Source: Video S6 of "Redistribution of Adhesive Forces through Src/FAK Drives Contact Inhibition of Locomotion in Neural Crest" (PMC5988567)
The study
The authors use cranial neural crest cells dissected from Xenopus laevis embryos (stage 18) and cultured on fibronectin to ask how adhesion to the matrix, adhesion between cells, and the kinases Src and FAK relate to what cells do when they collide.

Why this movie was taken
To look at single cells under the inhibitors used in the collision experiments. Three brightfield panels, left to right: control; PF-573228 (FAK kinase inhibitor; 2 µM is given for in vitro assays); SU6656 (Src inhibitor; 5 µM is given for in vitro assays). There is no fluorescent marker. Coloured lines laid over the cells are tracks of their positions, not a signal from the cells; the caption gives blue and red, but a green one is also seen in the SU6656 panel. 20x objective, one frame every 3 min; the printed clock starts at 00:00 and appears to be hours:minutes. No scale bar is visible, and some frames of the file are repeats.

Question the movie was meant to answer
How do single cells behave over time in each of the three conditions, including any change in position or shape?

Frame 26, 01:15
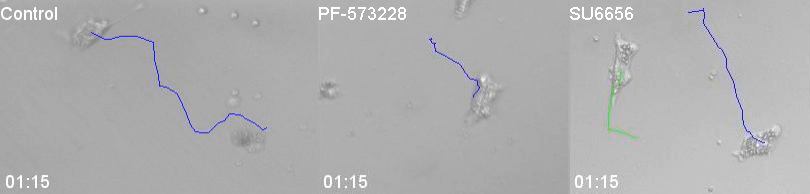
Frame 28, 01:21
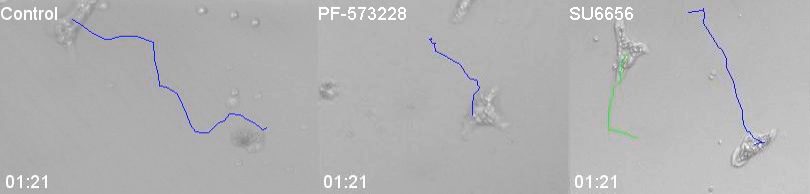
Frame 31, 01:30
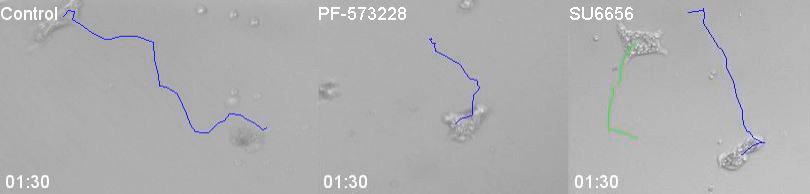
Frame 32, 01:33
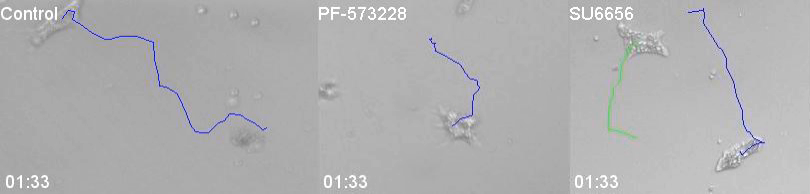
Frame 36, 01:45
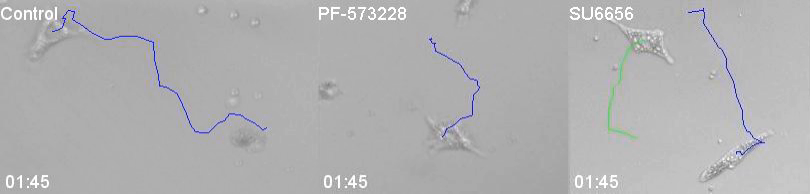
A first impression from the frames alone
A retracted rear seems to grow back to the same spot on the matrix, hold there, and release again. Frames: at 01:15-01:21 this end of the cell reaches a point beyond the turn in its path, and by 01:24 it has pulled in. Between 01:42 and 01:45 a thin process comes out of the same end. Its tip appears to stop very close to the earlier tip position, judged against the fixed particle nearby. It stays there through 01:54, becomes clear and club-shaped, and is gone by 01:57. The earlier notes treated it as a new competing protrusion. Established: retracting cells can leave thin membrane fibres tethered to the matrix. Inference: the cell may have refilled an unresolved retraction fibre, or regripped an adhesion or fibronectin footprint it had left, so its past position would bias where it can protrude. A chance return along the spindle's long axis is the main alternative.

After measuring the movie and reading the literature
Frog cell end re-extends over its old ground
In one drug-treated frog neural crest cell, one end pulled in and about 20 minutes later pushed a thin process back out near its old limit for some 9 minutes, but this single event can be explained by growth along the cell's long axis and does not show that the cell remembered the spot.

The deciding test, labelled membrane, adhesions and fibronectin in many cells, cannot be run on these movies, so the cause of this event stays untested.

What is seen is one event in one of two Src-inhibited cells. The cell spreads, then lengthens toward the lower left. Its upper-right end reaches furthest at 01:15, pulls in by 01:24, and at 01:45 a thin process emerges from it, stays out for four frames, becomes club-shaped and is gone at 01:57. The file is one 41-frame sequence played three times, and two fixed particles move by no more than a pixel, so drift does not create the return.

The claim of the same spot is partly right. The regrown tip lies 5.7-7.7 px from the furthest earlier tip and 0.7-2.1 px from the 01:21 position, with a process 7-10 px wide. It is therefore within about a tip width, but short of the old limit and closest to a position passed during withdrawal. The earlier end was a broad corner pushing outward, not an anchored tail.

Is memory of place needed? The process points within 5-15 degrees of the cell axis, and the old footprint is wide enough that processes of this length directed from -70 to +50 degrees all land on it. If direction stays within 15 degrees of the axis, a return as close as this occurs in 17-19% of simulated processes. With broad fans at the same length it falls to 3-6%, which goes against a purely random choice of direction. The nearest match was chosen after seeing the data, so these are guides, not p values. The cell axis is enough to make the return unremarkable, but does not exclude a tether. The faint mark beyond both tips is no evidence of one, since it is present before the cell arrives.

Of three other movies opened, only the SU6656 collision pair could test this; it shows a process withdrawn with no return, so 0 of 1. The FAK-inhibited cell showed no clear reuse of a site by eye.

The paper uses the movie to show that inhibited single cells migrate. Figures 5, 6, 7, S2 and S5 do not show the event. Protrusion-retraction cycles that probe surroundings are established, and footprints that steer cells back are described in MDCK cells. I favour ordinary cycling at one end of a two-ended cell, about 75% (inference), with a tether or footprint possible but unsupported.

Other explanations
1. Refilling of an unresolved retraction fibre (about 12%). For: same end, fast appearance within one 3-min frame, tip within 2.1 px of the f28 position. Against: no fibre visible in f29-35; the only mark there predates the cell. Brightfield cannot exclude a fibre below resolution.
2. Regripping of an adhesion or fibronectin footprint (about 8%). For: footprints bias MDCK migration. Against: nothing marks adhesion or matrix here; one event.
3. The fixed mark at (783,133) gave grip or a barrier (about 5%). For: both excursions end near it. Against: the first tip reached its edge and withdrew, the second stopped about 8 px short.
4. Drift, repeated frames or overlay as the source of the return: excluded, though the overlay limits tip measurement at f31-34 and f40-41.

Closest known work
PMC8942371 (opened, passages): states that membrane protrusion-retraction cycles let cells probe their surroundings and studies their Rac1/RhoA control. Same: an edge extends and retracts. Differs: other cells, no neural crest, and I found no test of return to a site.
PMC8257581 (opened, passages): MDCK cells on fibronectin lines deposit footprints with fibronectin and laminin that steer them back to visited ground. Same: an earlier visit could bias later protrusion. Differs: confined epithelial cells over many hours with conditioned-substrate controls; here one unconfined cell, one event.
PMC7614879 (not opened; search text): retraction fibres give memory of interphase shape around mitosis.
PMC10431708 (not opened; search text): fibroblast tracks steer cancer cells.
PMC5988567 (source, passages read). Left as new: nothing established; only an untested possibility of site reuse in a neural crest cell.

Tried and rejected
First tip segmentation joined the fixed mark and the track overlay and gave a constant 51.7; redone with pre-arrival background subtracted. An automatic search for regrowth onto old ground in all panels gave many hits, but its masks include false outlines, so I give no base rate. The left SU6656 cell was tried as a control: its upper end stalls and then advances, with no clear retract-and-regrow cycle; the f13 reading is a segmentation error and readings at y = 42 from f18 are the crop limit. The PF-573228 cell gains and loses processes with no clear return (by eye). The mark as cell residue was rejected because it precedes the cell. My first claim that the close return was simply expected was too strong: the simulation supports that only if direction is held near the axis.

